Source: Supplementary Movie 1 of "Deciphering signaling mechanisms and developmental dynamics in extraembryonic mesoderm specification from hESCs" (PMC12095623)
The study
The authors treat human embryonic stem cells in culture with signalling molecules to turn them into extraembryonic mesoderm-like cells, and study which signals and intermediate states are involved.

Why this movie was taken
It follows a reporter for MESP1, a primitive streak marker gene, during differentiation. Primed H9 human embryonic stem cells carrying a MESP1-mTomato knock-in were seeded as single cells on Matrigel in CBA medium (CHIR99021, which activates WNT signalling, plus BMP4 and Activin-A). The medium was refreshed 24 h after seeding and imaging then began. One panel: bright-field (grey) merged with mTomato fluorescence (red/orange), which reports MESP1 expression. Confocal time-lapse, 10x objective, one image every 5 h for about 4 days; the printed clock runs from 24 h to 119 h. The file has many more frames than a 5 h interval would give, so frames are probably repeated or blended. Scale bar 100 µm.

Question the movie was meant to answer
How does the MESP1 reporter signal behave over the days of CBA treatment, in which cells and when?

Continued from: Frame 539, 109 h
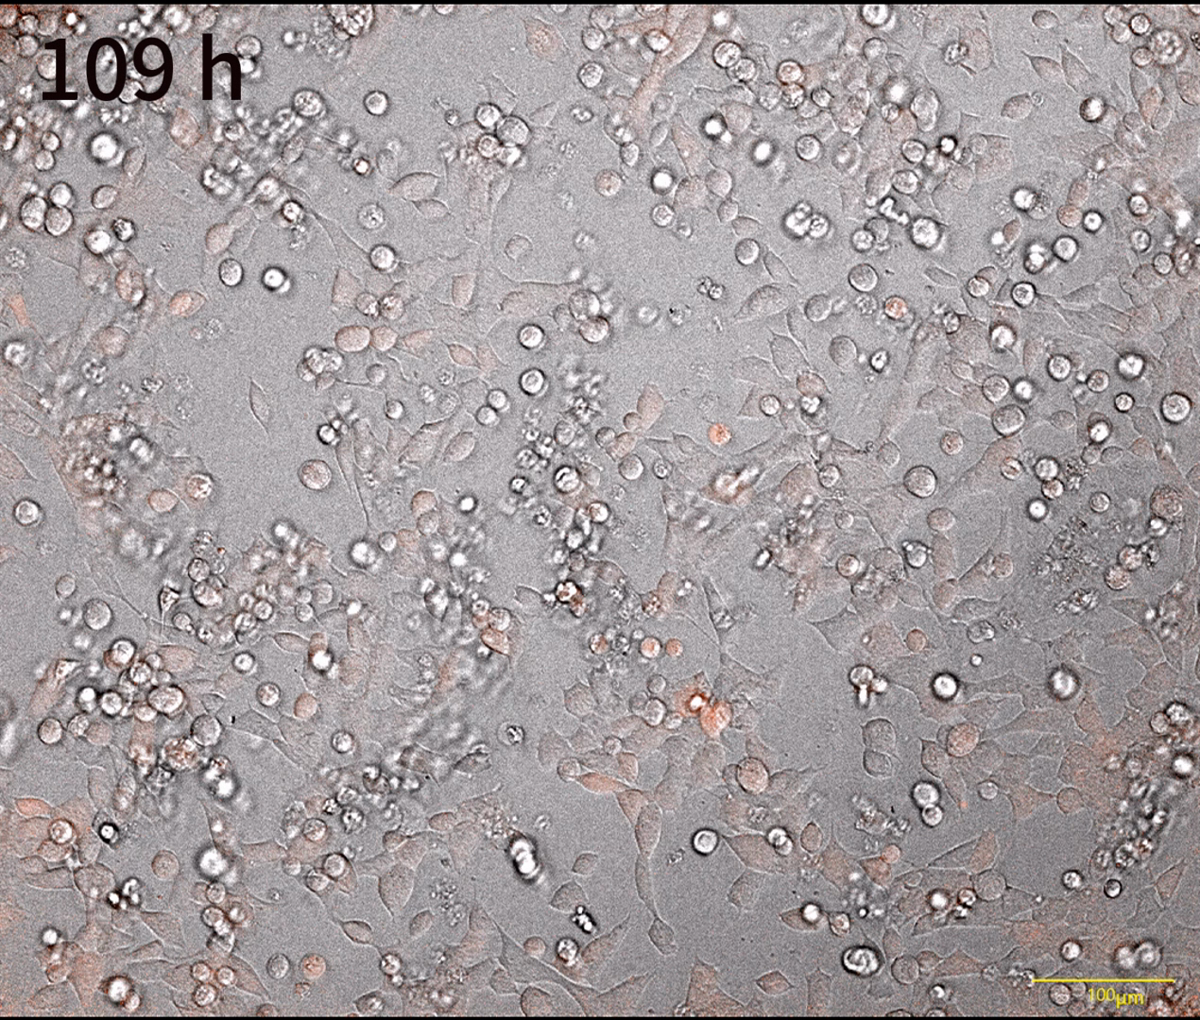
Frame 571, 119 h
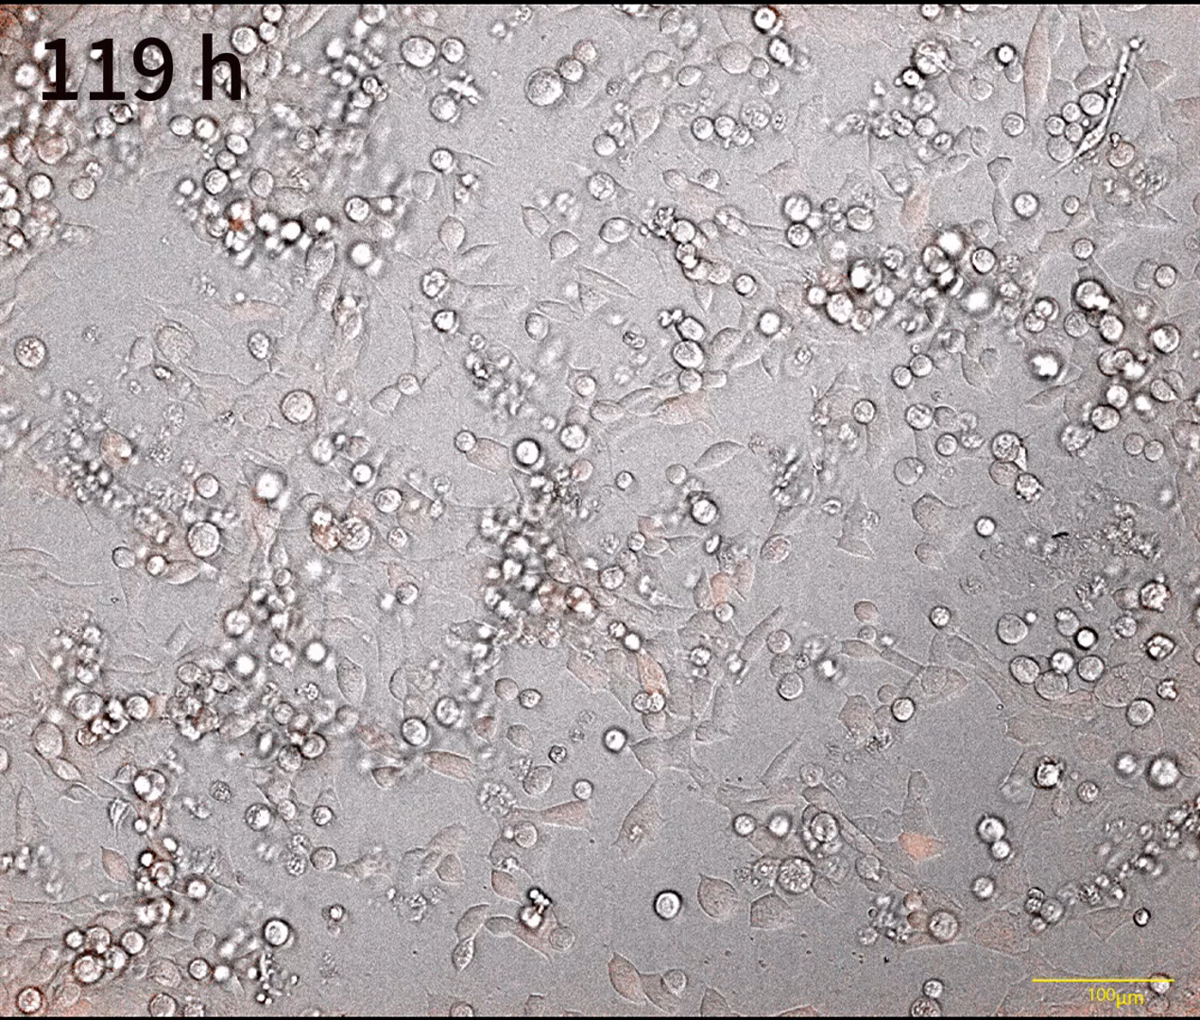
MESP1-mTomato ends as a faint residue in the surviving attached cells, as expected once the streak-like state has largely passed and leftover reporter is being diluted and degraded. The loss has not stopped: moderately labelled cells drop from about 36 at 109 h to 24 at 114 h and a dozen at 119 h. The strong compact clump of 109 h is no longer evident by 114 h, which fits condensed old reporter better than renewed expression. A few spread cells keep moderate signal, so exit is uneven or some responded late.

Loosened round cells are now gathered into heaps and chains, and a beaded heap persists near the culture's centre, suggesting that some debris sticks to the layer. Flat spindle and angular cells remain between the heaps.

Across the movie, reporter appears patchily from 29 h, reaches most cells by about 44–54 h, stays near its maximum to about 64 h, then fades steadily from about 69 h to the end. Whether the survivors became extraembryonic mesoderm-like needs other markers.

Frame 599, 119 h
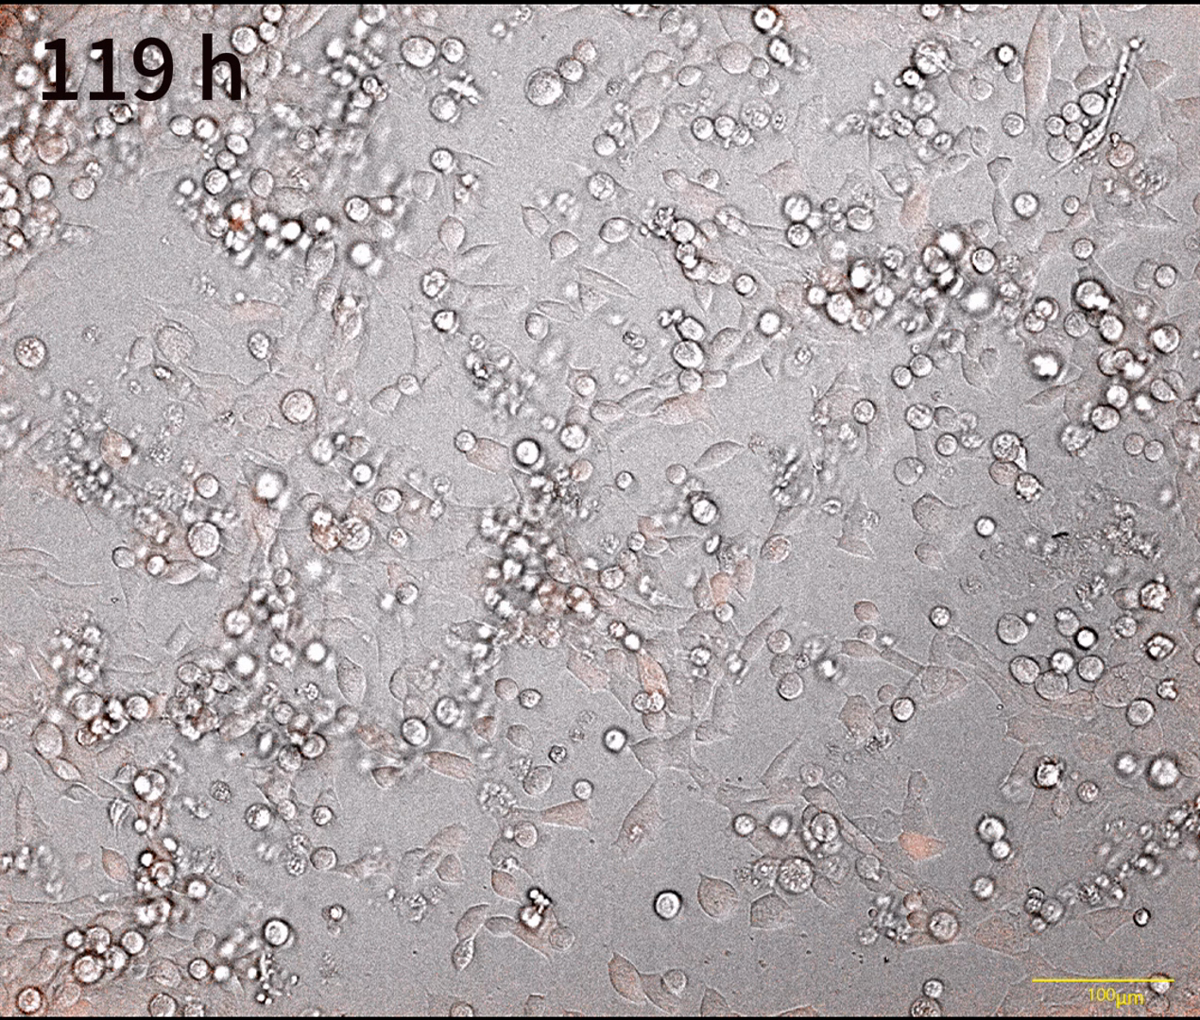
The cells have not advanced: attached cells, round cells and heaps keep their positions, outlines and mTomato levels, so this is still the 119 h sample and cannot show whether the last reporter is still being lost.

The held sample does show where the remaining reporter is most credible. A few flat, angular cells, one lying almost alone among pale neighbours and others beside the central heap, are clearly stronger than the cells around them. Neither stacking nor condensation explains this well, so they probably responded late, stayed longer in the MESP1 state or diluted their reporter less by division. The weakest signal is less secure, because a faint haze also covers bare substrate toward the field edges, so I may have overcounted residual-positive cells there. Several large round cells are granular inside but unbroken, which could be stress or early death, without proving either.

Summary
CHIR99021, BMP4 and Activin-A together mimic the signalling around the primitive streak. In other work they induce TBXT and EOMES, which activate MESP1 as cells become mesodermal. Here, about 150 scattered, spindle-shaped stem cells show no MESP1-mTomato at 24 h. About ten cells are labelled at 29 h, 30 at 34 h, 110 at 39 h and 170, probably more than half, at 44 h, so cells cross the threshold after different delays rather than together. Labelled cells reach roughly three-quarters at 54 h, and many gather into chains and patches. Signal per cell peaks near 54 h, while labelled cells increase to about 340 at 64 h, more than twice the starting population, so division has probably expanded the culture. From about 69 h reporter fades steadily, to about half its peak per cell at 84 h and about 40% at 94 h, probably as MESP1 transcription falls and protein is diluted and degraded; it is still falling at 119 h. Meanwhile many cells round up, conspicuously from 59–69 h, labelled and dark alike; some bead and fragment, and from 84 h they collect into heaps. Attached survivors flatten and link into an open, mesenchyme-like network. Whether they became extraembryonic mesoderm-like is not shown.

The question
The movie answers this well at population level. The MESP1 reporter rises and falls: absent at 24 h, patchy at 29–34 h, in most cells by 44–54 h, near its maximum from 54 to 64 h, then fading from about 69 h to a faint residue at 119 h. It appears in spindle, spread and rounded cells alike, while some neighbours stay dark. The 24, 44, 59, 84 and 119 h samples show this best. In an H9 MESP1-mTomato line described elsewhere, BMP4 brought on fluorescence after 24 h, scattered at first, with a peak at day 3 and a loss about two days later (PMC7295063); the course here is similar. mTomato lags and may outlast transcription, so the peak of MESP1 itself is probably earlier. Cells cannot be matched across 5 h gaps, so the movie cannot show whether every survivor passed through MESP1, or how long each expressed it.

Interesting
First, dark, well-spread cells sit beside labelled ones at 49–54 h. They may respond late, have already lost reporter, or bypass MESP1. The difference is clear; its cause is not. Imaging every 10–15 minutes with a nuclear tracker, plus sorting dark and labelled cells for later marker staining, would test this.

Second, widespread rounding builds as the reporter peaks and persists as it fades. About three-quarters of round cells carry mTomato at 59 h and more than half at 69 h, although bright-field glare hides this in the merged view. So MESP1 expressers do round up, but dark cells do too, and the cause could be death, weakened Matrigel adhesion, division or stress. I am confident of the rounding and its labelling, not of any causal link to MESP1; cells above the focal plane may also be missed. Z-stacks with caspase and viability dyes, and a MESP1 knockout, would help.

Third, a few flat cells remain clearly labelled at 119 h, which stacking does not explain. They may be late responders, prolonged expressers or slow dividers; I am moderately sure they are real. A destabilised reporter, MESP1 RNA-FISH and division tracking would separate these.

